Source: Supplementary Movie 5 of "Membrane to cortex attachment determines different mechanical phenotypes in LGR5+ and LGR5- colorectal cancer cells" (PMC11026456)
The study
The authors use organoids grown from patients' colorectal tumours to compare the mechanics of cells that express the stem-cell marker LGR5 (LGR5+) with those that do not (LGR5-).

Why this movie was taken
It is the second example of tracking cells under confinement. Sorted LGR5+ and LGR5- single cells, mixed 1:1, are squeezed between two parallel low-adhesion (PLL-g-PEG-coated) surfaces; the height is probably 4.5 µm and the organoid line probably PDO7, but the caption states neither. Left: LGR5+ cells are red (TdTomato driven by the endogenous LGR5 promoter), LGR5- cells are unlabelled, all nuclei are blue. The viability kit used also has a green stain for dead or dying cells; the caption does not say whether it is displayed. Right: tracks over the transmitted-light image (called phase contrast in the caption); tracking used segmented nuclei, which the pale outlines appear to be. No meaning is given for track colours or numbers. One frame every 5 min, 0 to 100 min (clock printed). No scale bar.

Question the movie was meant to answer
How do LGR5+ and LGR5- cells behave and move under confinement, and do they differ?

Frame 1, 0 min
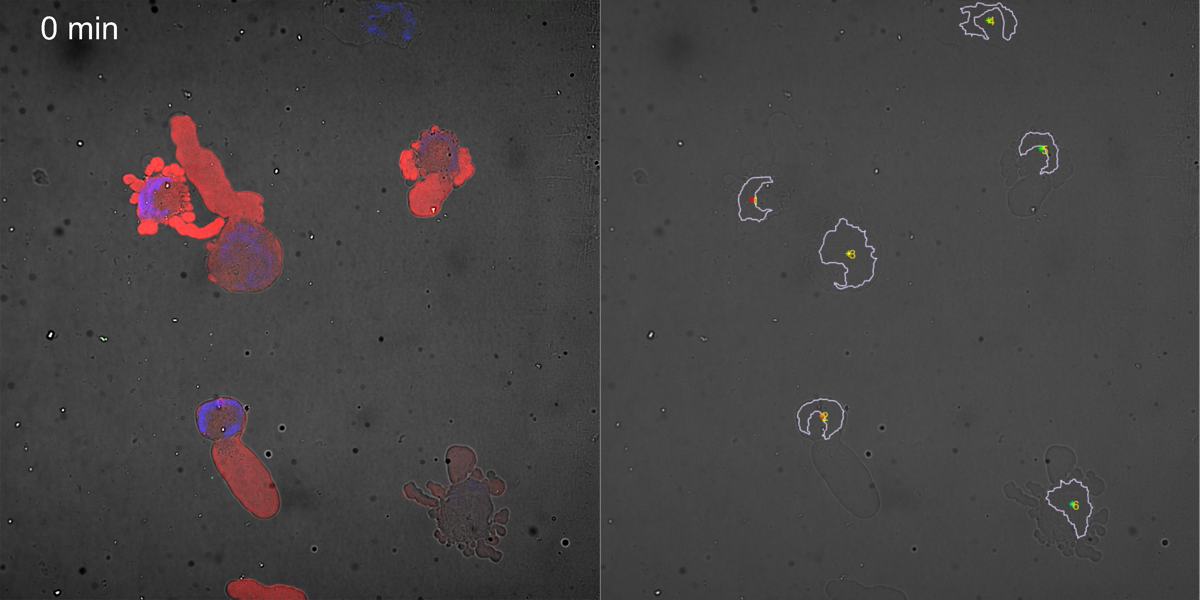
These are single colorectal tumour cells taken out of their epithelium and squeezed between two surfaces they can barely grip. Each has a contractile actomyosin cortex under its membrane, a pressurised cytoplasm, and a nucleus that is usually the stiffest large part. When cortical tension raises pressure, membrane can detach from the cortex or the cortex can rupture, and cytoplasm pours out as a bleb. In other cell types, flattening the nucleus triggers calcium and cPLA2 signalling that recruits myosin II, and a large, stable bleb can then drive migration with little adhesion. The experiment asks whether LGR5+ and LGR5- cells respond differently.

The cells are already blebbing at clock 0, so the response began earlier. Two LGR5+ cells each push out one large, sausage-shaped protrusion filled with smooth TdTomato, while the granular cell body, probably holding most organelles, stays behind with the nucleus. Two other LGR5+ cells carry many smaller lobes, one with a long curved arm. A cell with only faint TdTomato, LGR5-low or LGR5-, is ringed by blebs. The one TdTomato-free cell, presumably LGR5- and partly cut off by the field's edge, also has a broad, smooth bleb beside its nucleus, seen only as a transmitted-light outline, so blebbing is not exclusive to LGR5+ cells. Several nuclei form crescents along one side of the cell body, perhaps displaced by crowded organelles. Motion cannot be judged yet.

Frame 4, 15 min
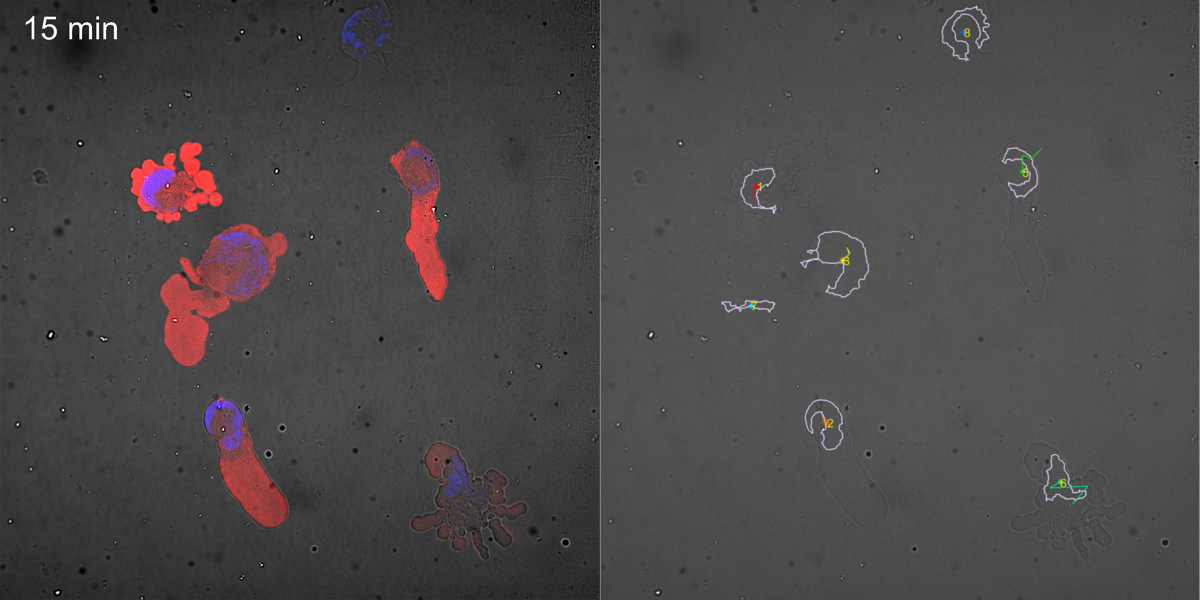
Large blebs do not commit these cells to one direction. The central LGR5+ cell withdraws its long protrusion by 5 min while blebbing elsewhere, then by 10 min extends another from nearly the opposite side, which is branched by 15 min. The LGR5+ cell beyond it changes from many lobes to one large protrusion, whose axis swings roughly a right angle between 10 and 15 min, by pivoting or by replacement. The presumed LGR5- cell does the same: its broad bleb is gone by 5 min, and by 10 min it extends a single smooth protrusion in a new direction, longer and curved by 15 min. So these shapes are states a cell can switch between, whether or not it carries TdTomato. Probably a new cortex assembles and contracts in one bleb, pushing cytoplasm out where the cortex is weaker.

The lower LGR5+ cell keeps its single protrusion throughout, and nuclear material now reaches into its neck. The compact LGR5+ cell and the weakly labelled cell keep remodelling many blebs.

Nuclei have shifted by less than their own width, so protruding is not yet effective travel, perhaps because grip is poor. The new outline 7 contains no nucleus and the weakly labelled cell's nuclear outline changes sharply, so those tracks overstate movement. The presumed LGR5- cell, cut by the field's edge at first, restarts as a new track, which hides its early displacement.

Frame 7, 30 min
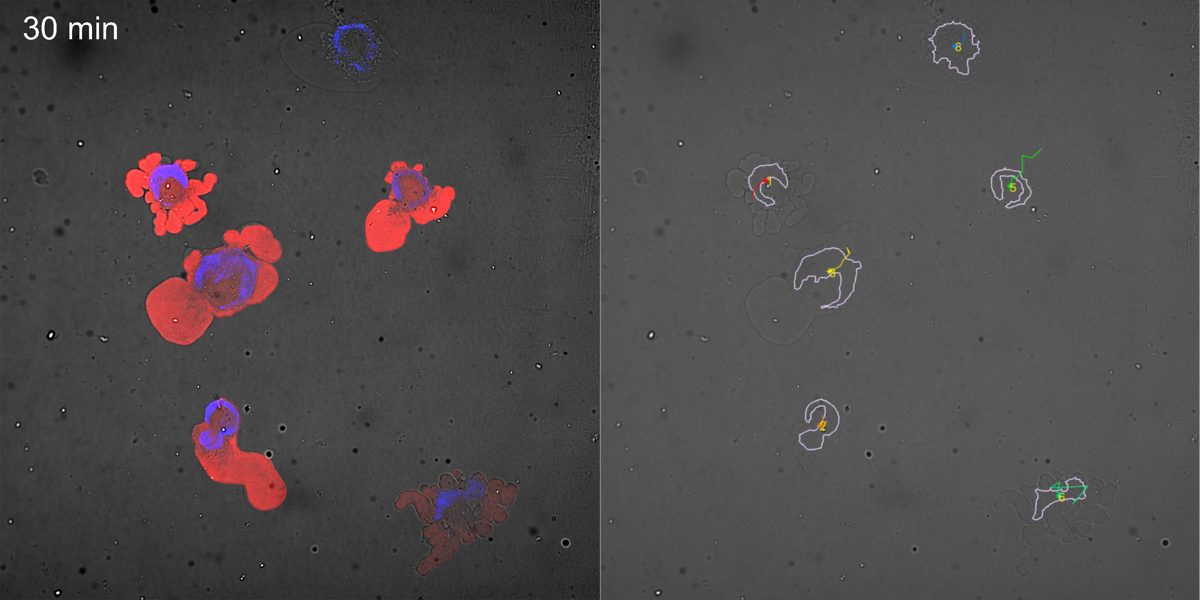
The presumed LGR5- cell polarises as strongly as its LGR5+ neighbours, then fails. At 20 min it holds one smooth protrusion longer than its own body, and at 25 min the protrusion is wider while small blebs ring the body, so strong blebbing needs no visible TdTomato. By 30 min that protrusion is gone, a thin membrane outline has ballooned around and to one side of the body, and bright granules crowd the nucleus, as if the cortex no longer holds the membrane and the cell is beginning to lyse. Its nucleus has moved by roughly one nuclear width since the start, about as far as the LGR5+ cell beyond the centre.

The central LGR5+ cell cycles from separate rounded blebs at 20 min to one long, bent arm at 25 min, then to a broad bleb with new lobes on the opposite side. The LGR5+ cell beyond it swings its protrusion sideways and back, then breaks up into several lobes. As one protrusion shrinks while others fill, cytoplasm is probably being redistributed by cortical contraction that keeps finding new weak points.

The lower LGR5+ cell stays the most persistent, but by 30 min its protrusion has bent and narrowed midway, probably from local contraction. Its nucleus remains two-lobed at the neck, perhaps wedged there. The compact LGR5+ cell alternates between long arms and short lobes.

Nuclei still travel far less than the protrusions extend, consistent with poor grip or unsteady polarity.

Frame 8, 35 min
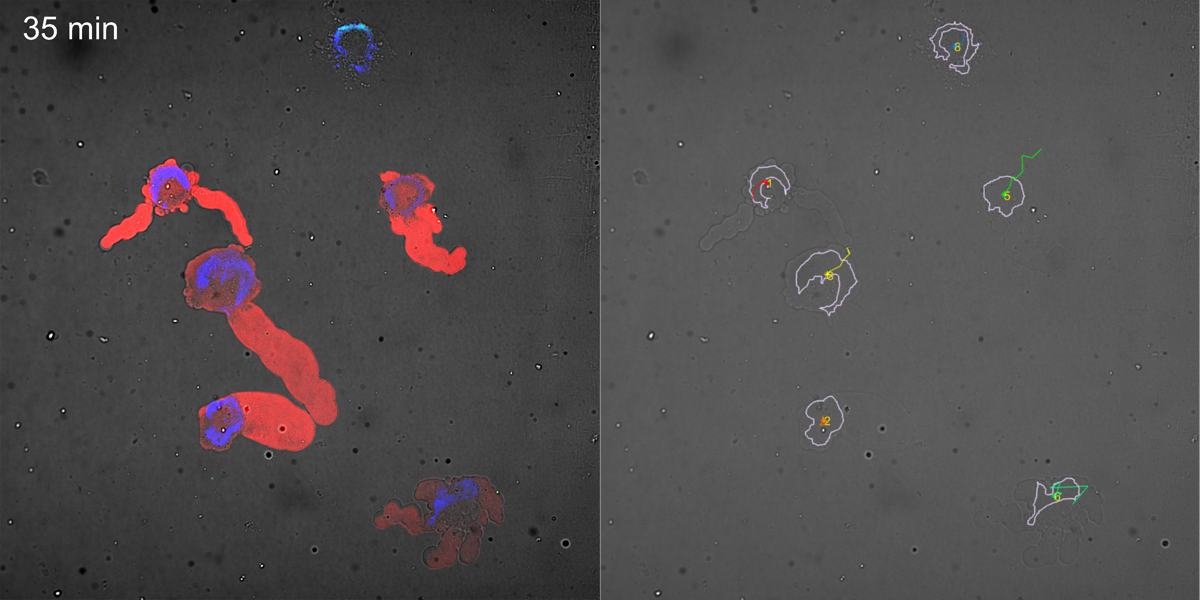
The LGR5+ cells gather their cytoplasm into fewer, longer protrusions, probably as contraction empties competing blebs into the outlets that give way most easily. In the central cell, the broad bleb and the lobes opposite it retract, leaving tiny blebs, while one long arm fills from another side. Its scalloped edge suggests growth in successive bleb-like steps. The cell beyond it merges or replaces its lobes with one bent arm, but the compact cell sends out two arms, so it has no single front.

The lower cell's protrusion swings and loses its narrowing, showing that this constriction was reversible. Its nucleus no longer reaches into the neck, so any wedging was temporary. Nuclei still move little.

The presumed LGR5- cell is now probably dead. One edge of its nucleus takes up a second stain that no other cell shows, which matches the kit's dead-cell stain and suggests that this channel is displayed. The uptake follows the granular, ballooned state of 30 min, so membrane failure came first. Its membrane outline survives only as a fainter, wider ring, and the nucleus stops moving. From here its track reports a corpse and says nothing about migration.

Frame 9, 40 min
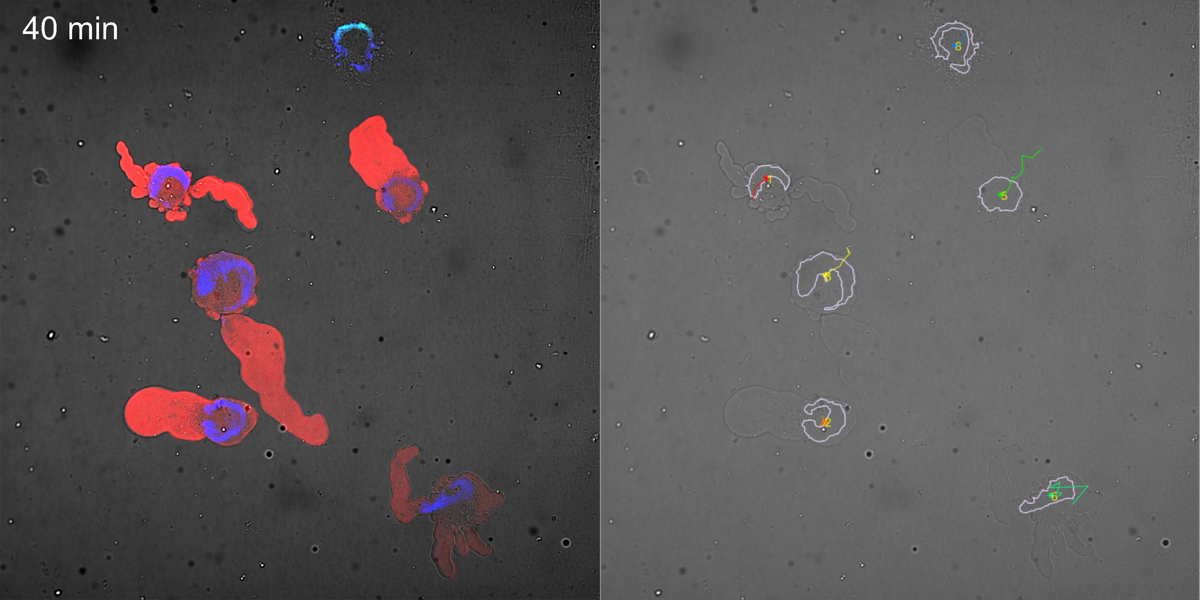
Even the most persistent LGR5+ cell can reverse its polarity within five minutes. The lower cell loses its long-held protrusion and now has a comparably large one on the opposite side of its body, so its earlier persistence was not a fixed front. Its nucleus rounds into a C but barely moves. The LGR5+ cell farther across likewise replaces its bent arm with one broad protrusion on nearly the opposite side. Probably cortex rebuilt in the old bleb contracts and drives cytoplasm back through the body and out where the cortex is weaker; grains at the new bases may be organelles carried in that flow.

The central cell keeps its protrusion, but its neck pinches to a thin link with a nuclear-stain fleck inside, perhaps a local contractile ring; separation is not shown. The weakly labelled cell reshapes its lobes into narrow fingers and one long arm.

In the presumed LGR5- cell, the apparent dead-cell stain spreads farther along the nucleus while the body stays static, which supports death. Elsewhere too, reversals bring little nuclear travel.

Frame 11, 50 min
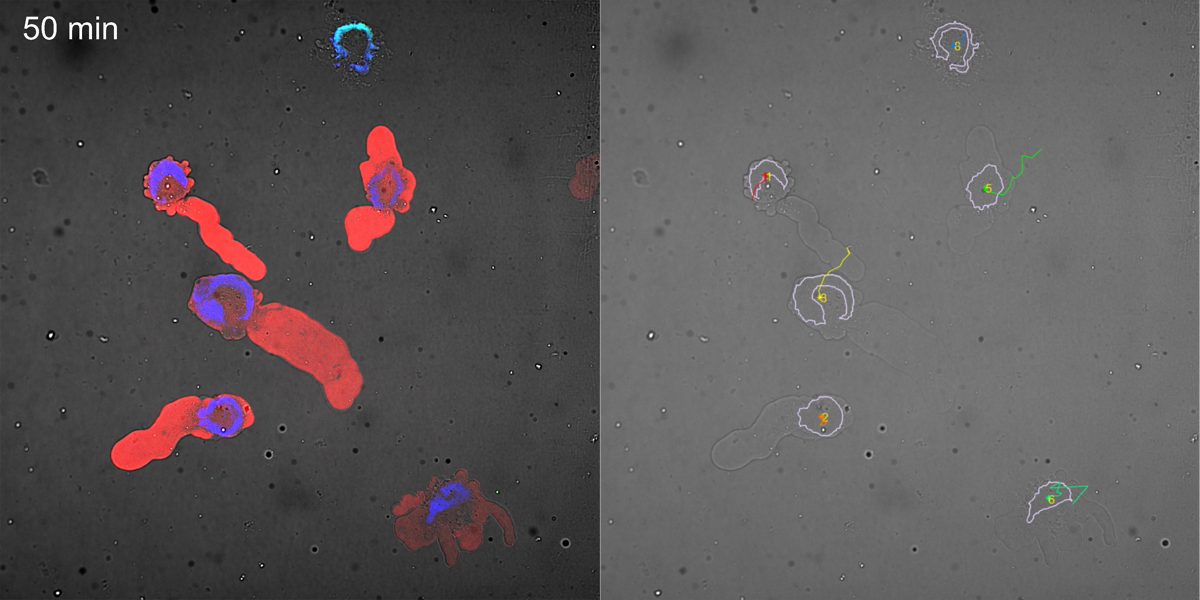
The central LGR5+ cell shows that its pinched neck was a reversible constriction, not a separation. By 45 min the neck has widened, the protrusion is shorter and broader, and lobes swell on the opposite side. By 50 min those lobes have gone and one wide protrusion extends again, its axis swung sideways. Cytoplasm probably flowed back through the neck, then out again as contraction flattened the competing lobes.

The compact LGR5+ cell similarly loses one of its two arms while the other lengthens, leaving a single front and small blebs around the body. The LGR5+ cell farther across does the reverse, splitting its protrusion into several lobes, and the weakly labelled cell's fingers merge or give way to broader lobes. The lower cell keeps its reversed protrusion, though it narrows and bends.

The central nucleus shifts only a fraction of a body width, and the others little, so even consolidated fronts have not yet produced efficient travel. The presumed LGR5- cell remains inert, leaving the comparison between populations unresolved.

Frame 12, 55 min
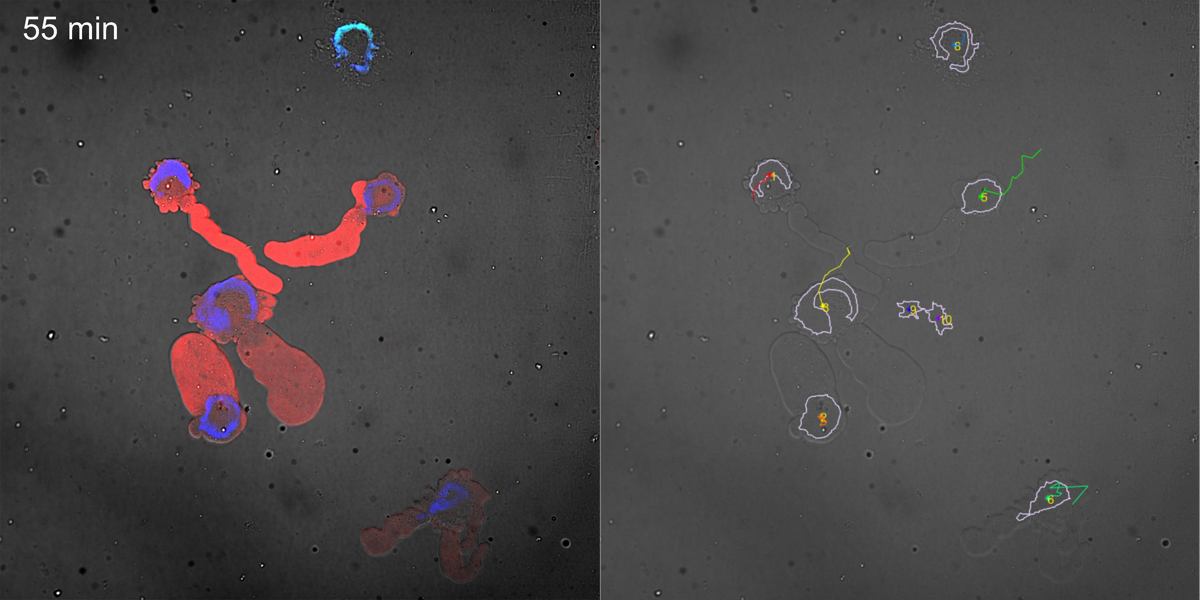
The LGR5+ cells keep redirecting cytoplasm, probably as cortex rebuilt around one bleb contracts and pressure finds a weaker outlet. The cell farther across empties its competing lobes into one long, bent arm beside a small side bleb. The lower cell replaces or pivots its protrusion by roughly a right angle and forms a broad oval lobe. Its nucleus barely moves, so the front turned without carrying the body. The central cell's protrusion shortens, widens and swings while small blebs rise around its body. The compact cell is steadier, lengthening its arm up to the central cell's edge, with no clear response to contact. The weakly labelled cell gathers its lobes into two arms, its nucleus drawn out toward one.

Small steps nevertheless add up in some cells: over 55 min the central cell's nucleus has drifted about 0.8 of its body width and that of the cell farther across nearly two of its own widths, while the lower cell's nucleus has stayed in place. New outlines 9 and 10 enclose no nucleus, and the presumed LGR5- cell stays inert.

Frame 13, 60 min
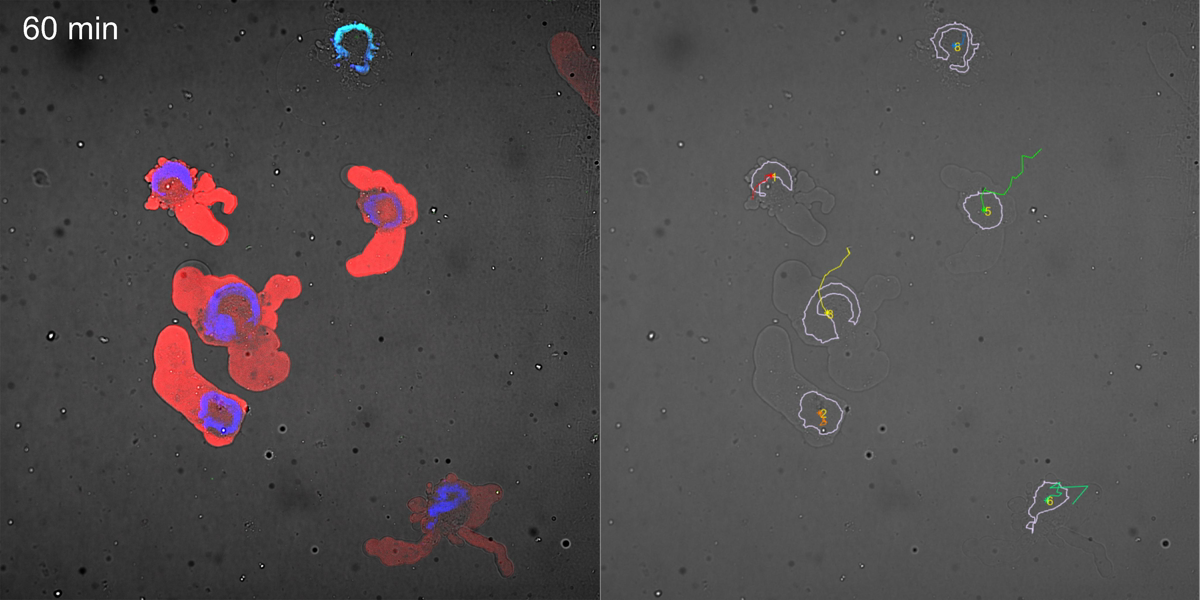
Several LGR5+ cells break up single fronts within five minutes, probably as contraction of the older protrusion drives cytoplasm toward newly weakened cortex. The central cell's large protrusion shortens while a broad lobe fills on the opposite side and a forked one on its flank. The compact cell's long arm shrinks to a stubby one, losing contact with the central cell, and hooked side arms appear. The cell farther across now carries two protrusions, one curling around its body.

Clear membrane outlines extend beyond the TdTomato at two lobe tips. Probably these edges moved between the fluorescence and transmitted-light exposures, implying bleb dynamics much faster than five minutes.

The lower cell instead elongates and bends its lobe, while its nucleus stays put. The weakly labelled cell reshapes its arms, with a narrowing knob of its nucleus pulled toward the neck of one, and nuclei elsewhere shift only slightly. Outlines 9 and 10 vanish, confirming they were not cells. A dim TdTomato-positive cell, glimpsed at the field's edge since 45 min, reaches in again with its nucleus out of view; the presumed LGR5- cell remains inert.

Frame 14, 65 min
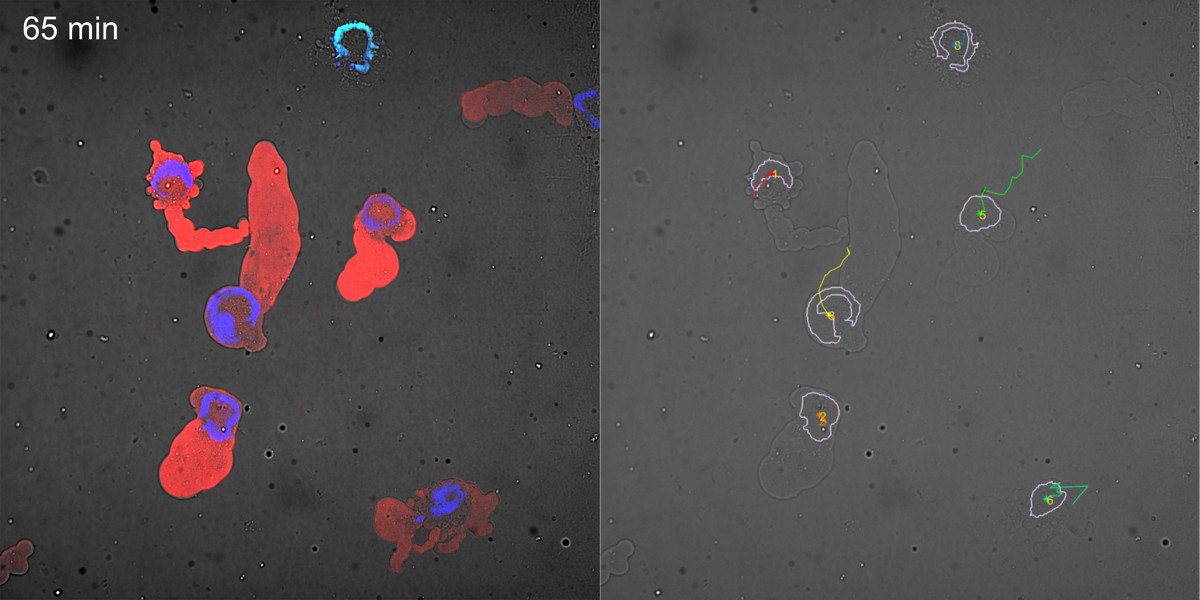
The central LGR5+ cell gathers the cytoplasm of its three competing lobes into one very long arm, roughly three body diameters long, within five minutes. Its body shrinks to a tight, dim rim around the nucleus, with one small residual lobe. This suggests contraction around the body squeezed the TdTomato-filled cytoplasm into a single outlet. Dark grains at the arm's base may be organelles drawn in with the flow, yet the nucleus hardly shifts, so even this strong polarisation has not carried the body along.

The compact cell concentrates into a thin, angled arm whose scalloped outline fits stepwise blebbing; its tip reaches the central cell's arm, without an evident response. The lower cell redirects its protrusion by more than a right angle, leaving a small lobe near the old base. The cell farther across loses its curled protrusion.

The weakly labelled cell draws its arms back into shorter lobes, but a knob of nuclear stain stays at one neck, apparently separated from the main nucleus. It may be nuclear material squeezed into the neck by outflow, joined by a link too thin to see.

The TdTomato-positive cell at the edge now shows part of its nucleus behind a long protrusion. The presumed LGR5- cell remains inert.

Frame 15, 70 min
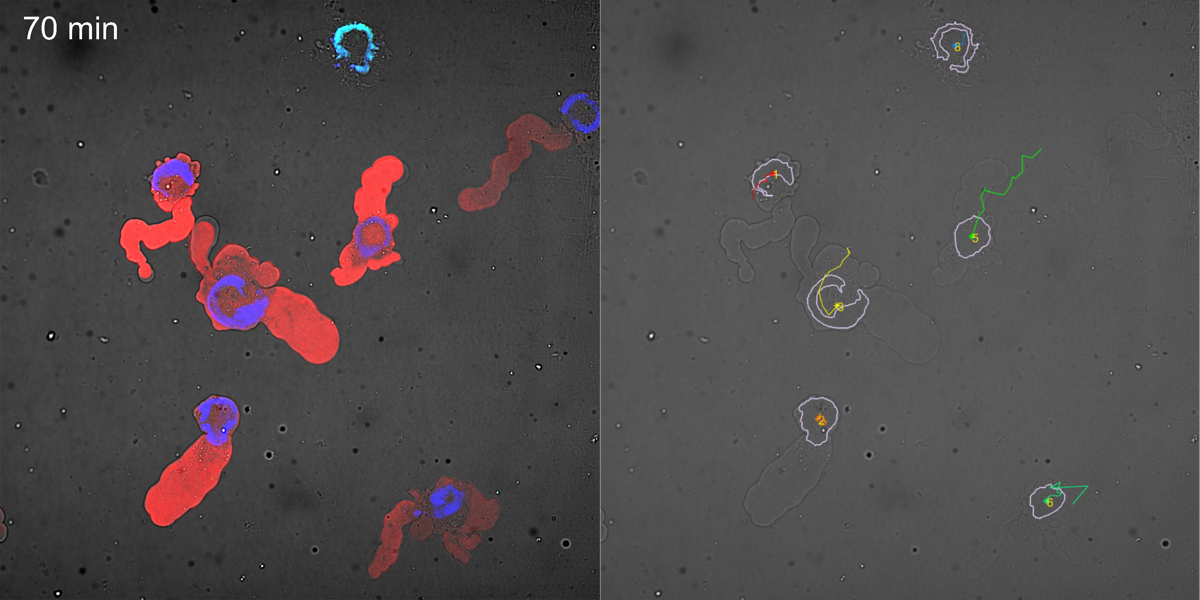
The central LGR5+ cell dismantles its strongest polarisation within five minutes. The very long arm is gone, a broad protrusion now extends from nearly the opposite side, and the body, previously squeezed to a rim, refills and sprouts lobes. Probably the arm built its own contractile cortex and drove cytoplasm back through the body into weaker outlets. One thin finger's membrane outline lies beyond its TdTomato, so it was probably moving quickly between exposures.

The LGR5+ cell farther across also reverses, sending its main protrusion the other way. Its nucleus takes one of its larger steps, over half a nuclear width, opposite to the new protrusion and toward the old one. With so little grip, this could be recoil from cytoplasm moving the other way, or the body following its former front.

The compact cell's arm now bends away from the central cell; whether contact influenced this is unclear. The lower cell keeps its front, absorbs its residual lobe, and its nucleus again tapers into the neck. The weakly labelled cell lengthens one arm, and the presumed LGR5- cell remains inert.

